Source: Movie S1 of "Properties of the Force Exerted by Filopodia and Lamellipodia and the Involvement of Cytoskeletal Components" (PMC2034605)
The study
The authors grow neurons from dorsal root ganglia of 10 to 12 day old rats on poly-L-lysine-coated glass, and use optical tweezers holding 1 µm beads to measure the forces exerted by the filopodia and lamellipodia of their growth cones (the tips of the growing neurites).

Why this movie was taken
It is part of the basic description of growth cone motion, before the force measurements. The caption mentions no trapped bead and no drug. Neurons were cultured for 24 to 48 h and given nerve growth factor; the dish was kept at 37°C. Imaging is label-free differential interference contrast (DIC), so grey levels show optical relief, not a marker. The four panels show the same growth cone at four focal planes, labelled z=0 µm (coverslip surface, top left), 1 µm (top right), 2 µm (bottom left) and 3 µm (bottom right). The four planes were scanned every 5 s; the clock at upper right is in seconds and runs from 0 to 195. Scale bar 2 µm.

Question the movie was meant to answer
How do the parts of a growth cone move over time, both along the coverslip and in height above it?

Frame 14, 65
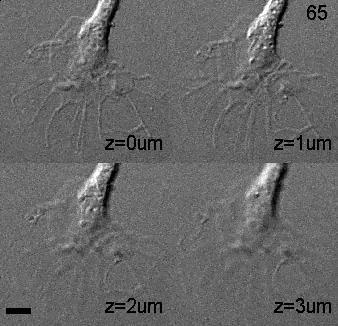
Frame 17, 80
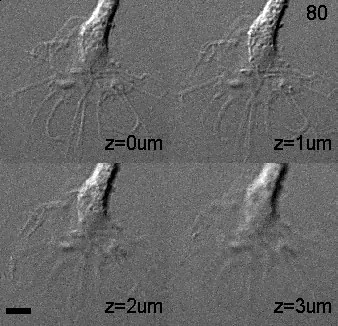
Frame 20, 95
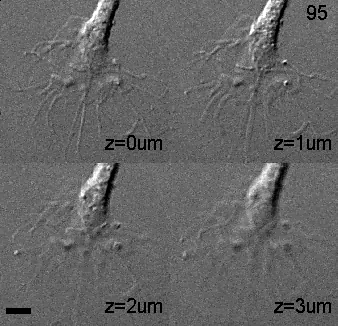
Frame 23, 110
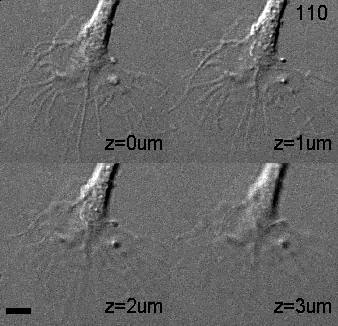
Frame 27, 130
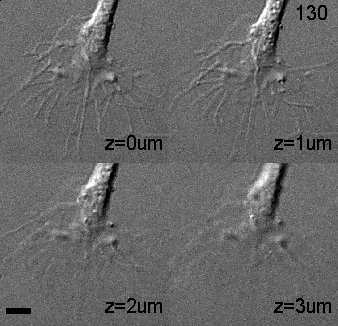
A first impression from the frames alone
A filopodium gains more than 3 µm of reach in one 5 s step, apparently by swinging down rather than growing. Seen: at 100 s two compact spots stand at 3 µm beyond this flank. At 105 s they are gone, and a long smooth process curves forward from the shaft at 0-1 µm. Established: filopodia of such neurons extend at about 0.1 µm/s (PMC4713067), so growth would add roughly 0.5 µm in this step. Inference: an upright or folded filopodium pivoted or unfolded onto the glass. If so, reach and bead contact can change at the speed of a mechanical swing, which matters for force measurements that assume protrusion at polymerisation speed. Overlap between neighbouring processes could mimic the event.

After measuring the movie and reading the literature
Filopodia swing and overlap, mimicking sudden growth
A thin nerve-cell feeler seemed to lengthen by 3 µm in five seconds, but it was already long and ran to the picture's edge, and its new stretch overlaps a neighbouring feeler that may just have dropped onto the glass, in line with the fast three-dimensional searching the authors report.

Growth cone filopodia lift off the glass and swing about. The first reader saw two bright spots at 3 µm vanish between 100 and 105 s while a long process appeared near the glass, and read this as one filopodium gaining more than 3 µm by swinging down.

What cannot be tested comes first. This is one event in one growth cone. The time of each plane within the 5 s is not given, nothing marks the actin core, and the process runs out of the field. So constant length, speed and cause are open. The other movies opened have one focal plane.

The raw appearance is real. The left spot stands 16.8 SD above background at 100 s and is gone at 105 s; drift is at most 0.3 px. The long process is plain at 1 µm at 105 s.

The gain is not established. The shaft process was already about 5.2 µm long at 100 s, reaching the left border at 2 µm height. At 105 s it measures 4.8 µm to a junction and 7.7 µm if everything beyond is counted. Both are cut by the border, so at most about 2.5 µm is visible.

The junction is the kink of a neighbouring front filopodium. At 100 s, on the coverslip, a segment about 3.7 µm long already hangs from that kink. At that position it is the strongest of all 40 frames (11.2, next 3.9), and stands above a null that imitates hand drawing (5.1); it is absent 1 µm higher. A spot stacks through 1, 2 and 3 µm at that neighbour's tip in all three frames at 85-95 s, as an upright end would. The likely story is that this end lay down and the shaft process swept across it, so that two filopodia read as one.

Against this: the stack detector fires in six other frames, a freer line search did not single out 100 s, a spot at 3 µm coexists with the flat segment at 100 s, and at 105 s the shaft process continues smoothly through the junction. Swinging is plausible; which filopodium swung is inference.

The paper already reports the behaviour from this movie: exploration of three-dimensional space at up to 1.2 µm/s and heights of 1-3 µm, pivoting, and lateral collisions kept apart from protrusion. Fig 1, Fig 2 and Fig S1 show bead collisions, not this event. Growth at 0.10 µm/s is confirmed in PMC4713067, and later papers describe rotation and kinked searching. The finding is ordinary searching with an overstated gain.

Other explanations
1. One shaft filopodium pivots or unfolds and gains >3 µm (first reader), about 15%. For: smooth continuation through the junction at 105 s, z=1; a line towards the z=3 spot at 100 s. Against: already at least 5.2 µm at 100 s; ends cut by the field; a segment already hung from the neighbour's kink.
2. Fast tip growth, about 3%. At 0.10 µm/s (PMC4713067) growth gives 0.5 µm in 5 s. Not needed once the above is counted.
3. Sequential-plane effect as the sole cause, about 10%, and probably contributing. For: four planes per 5 s; at 80 s, z=2 a rippled streak at the front tip looks like motion during acquisition. Against: the junction persists over 105-115 s.
4. Drift, splice or display artefact, below 2%: drift 0.3 px or less, no repeated frames.

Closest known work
Nearest: PMC2034605 (source, opened): same movie, 1.2 µm/s 3D motion, heights 1-3 µm, pivoting. Left as new: only the description of one event, not a new behaviour.
PMC5736583 (passages opened): 3D DIC of hippocampal growth cone filopodia, right-screw rotation at about a few degrees per second, in collagen gel; no fold-down onto glass in the passages read.
PMC8960877 (passages opened): filopodia rotate, sweep, bend and coil; mean tip angular velocity on glass about 0.37 deg/s, non-neuronal cells.
PMC9068697 (passages opened): 'searching' growth cone filopodia bend at the cofilin/fascin transition; same kinked searching, no height in the passages read.
PMC4713067 (passages opened): DRG filopodia growth 0.10 µm/s, measured at height 0; confirms the first reader's figure.
PMC3749134 (passages opened): filopodia tips can reach 0.8-1 µm/s.

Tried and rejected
Path lengths as evidence of gain: rejected, the process meets the field edge before and after. Row-by-row contrast for the distal segment: consistent positions but single rows mostly 2-3 SD, weak alone. Free ray search from the kink: not specific. Stacked-spot detector as a test for upright filopodia: fires in 9 of 40 frames, so not specific. Swing speed: not given, plane times unknown. Swinging in S2-S4 judged by eye only.

